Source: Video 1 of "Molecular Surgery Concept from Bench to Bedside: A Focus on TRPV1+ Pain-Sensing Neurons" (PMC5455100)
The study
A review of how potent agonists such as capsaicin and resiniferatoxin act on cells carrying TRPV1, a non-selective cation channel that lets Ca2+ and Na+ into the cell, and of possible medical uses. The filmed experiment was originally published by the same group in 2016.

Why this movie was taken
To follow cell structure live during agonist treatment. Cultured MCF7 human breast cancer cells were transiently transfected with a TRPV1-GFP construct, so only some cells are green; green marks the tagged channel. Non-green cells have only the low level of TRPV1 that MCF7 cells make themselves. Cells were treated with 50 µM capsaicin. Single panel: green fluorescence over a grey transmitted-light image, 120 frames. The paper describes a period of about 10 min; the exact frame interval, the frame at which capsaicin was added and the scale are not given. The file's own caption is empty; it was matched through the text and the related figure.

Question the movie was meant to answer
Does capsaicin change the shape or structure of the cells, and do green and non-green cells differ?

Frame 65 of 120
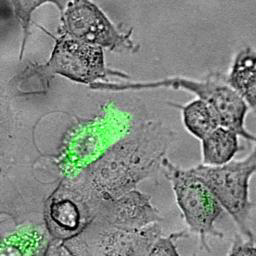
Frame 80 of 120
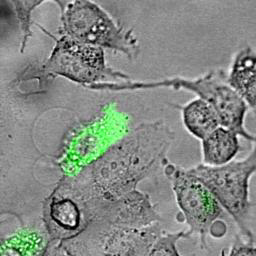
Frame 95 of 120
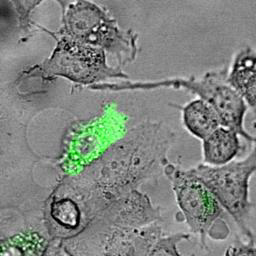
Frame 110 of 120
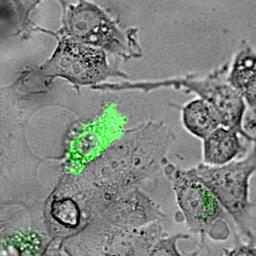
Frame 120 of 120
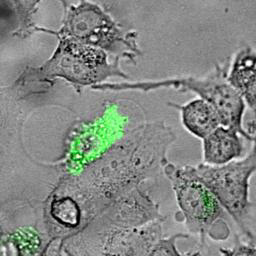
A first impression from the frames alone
One strong expresser loses most of its TRPV1-GFP signal in a delayed drop that then stops. The frames show the clumped TRPV1-GFP in this cell dimming sharply between about frames 80 and 95, long after fragmentation and blebbing, then levelling off with the fragments still separate. The largest expresser stays bright and the weak one hardly changes. Bleaching across the field should not pick one cell, although saturation could hide moderate loss in the largest cell. GFP fluorescence falls at acid pH, so one inference is a late change such as plasma membrane permeabilisation, acidification of the cytosol, or loss of part of the tagged membrane. A plateau suggests a sudden change in one pool rather than steady decay. Local focus drift or partial detachment near the image edge remains possible.

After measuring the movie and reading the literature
One capsaicin-treated cell dims late; cause open
In one of three green cells, cut by the image edge, the TRPV1-GFP signal fell by roughly two-thirds over about 16 frames late in capsaicin treatment and then partly recovered; whether the cell's membrane failed or the cell moved out of focus cannot be told from this movie.

The deciding tests are missing: no z-stack, membrane dye or pH probe. What follows is a firm measurement with an open cause, from 1 of 3 green cells in one movie.

Capsaicin opens TRPV1; cells rich in the channel take up calcium and sodium, bleb and may die. The lower-left bright cell holds its GFP steady until about frame 78, falls to 0.37 by frame 96 and about 0.3 at 102-104, then climbs back to about 0.43. Its 16-frame ratio from frame 80 is 0.38; the lowest in the same cell over starts 1-62 is 0.92, and the lowest ever in the other two cells is 0.82-0.84. Bleaching or clipping does not explain a late fall in one cell with about 5% of pixels clipped.

The signal scales down nearly equally in bright and dim areas, and its pattern is as well preserved (r=0.90) as over a similar interval without loss (0.92). That speaks against loss of one tagged pool. The cell's own transmitted-light texture stays sharp, and its bleb interior fades toward the medium. Together these fit late membrane failure.

Several measurements go the other way. A cell edge beside it loses about 17% of its sharpness and debris about 8% during the drop, and the GFP level follows debris sharpness with r=0.96. Two slow declines correlate easily, frame-to-frame changes do not (-0.02), and a similar earlier debris decline brought no GFP loss; still, a local focus or tilt change is a serious rival. The partial recovery follows the field focus index, r=0.85. The bleb began fading before frame 60, and its right edge moved from about frame 72, so it is no precise time marker.

If membrane failure did occur, the reason why anchored GFP dims is untested. Acid quenching alone would need about pH 5.8 by my calculation, below the roughly 6.6 measured in worm necrosis. Cells that become permeable lose soluble cargo, but this GFP is fused to a membrane channel, so it would first have to be cut off.

I put a terminal change in this cell at 45%, focus or rounding at 40%, and acidification with an intact membrane at 10%. The source paper describes blebbing followed by loss of integrity, and Figure 2 shows this cell darker at 10 min without comment. The nearest known work is therefore the source itself; only the time course in one edge-cut cell is left as new. The 2016 original could not be read. This is a modest lead.

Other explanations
1. Local z-shift, tilt or rounding out of the optical section, about 40%. For: neighbouring edge loses about 17% and debris about 8% of sharpness over frames 78-102; level correlations with LL 0.96 (debris) and 0.76 (field); partial recovery follows the focus index; LL grey texture rearranges (correlation with frame 78 down to 0.55 at 98); cell is cut by the edge. Against: uniform scaling, GFP pattern r=0.90, LL stays sharp, and an earlier debris sharpness loss of about 10% came with no GFP loss. Slow shared trends make the level correlations weak evidence. A thin fluorescence section over non-confocal transmitted light would not be excluded.
2. Cytosolic acidification with a closed membrane, about 10%. For: uniform dimming. Against: with EGFP pKa near 6 (established knowledge) it needs about pH 5.8 (my calculation, assuming a linear display), versus about 6.6 measured in one necrosis system.
3. Loss of one tagged pool, below 5%: bright and dim pixels scale together.
4. Bleaching or display clipping, below 2%: flat for about 75 frames, one cell only, 5% clipped.
5. Escape of soluble GFP already present: unlikely, bleb interiors show no green, but the display sets dim green to zero.

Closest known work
Nearest: PMC5455100 (opened): same movie; blebbing, later membrane failure, endpoint image of the dimmer cell. Left as new: only the time course of the dimming in one cell.
PMC5996173 (opened): capsaicin and TRPV1-dependent loss of membrane integrity by propidium iodide flow cytometry; population data, no tag dimming in passages read.
PMC8720079 (opened): cells that become permeable lose nearly all loaded dextran; soluble cargo, different trigger, no tagged channel.
PMC3720247 (opened): cytosolic pH falls to about 6.6 in necrotic worm gut.
PMC5481018 (opened): same group, MCF7; no such GFP drop in passages read.
PMC6629181 (opened): TRPV1-pHluorin dims in acid compartments; trafficking, not death.
Pecze 2016b, the original experiment, was not found and is unread; it may report this.

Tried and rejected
Circle fitting of the bleb was contaminated by clumps; kymographs used instead. Exponential and logistic fits were indistinguishable (rss 0.0225 versus 0.0211), so no abrupt start is claimed. The field focus index alone suggested steady focus; sharpness measured next to the cell showed a decline, so my earlier confidence against focus was lowered. The idea that bleb growth restarts exactly with the drop was withdrawn: the right edge moved from about frame 72. Bleaching, spliced frames, lateral exit and clipping rejected. Decline of the dimmest pixels before frame 80 probably reflects retraction of the cell margin (inference).

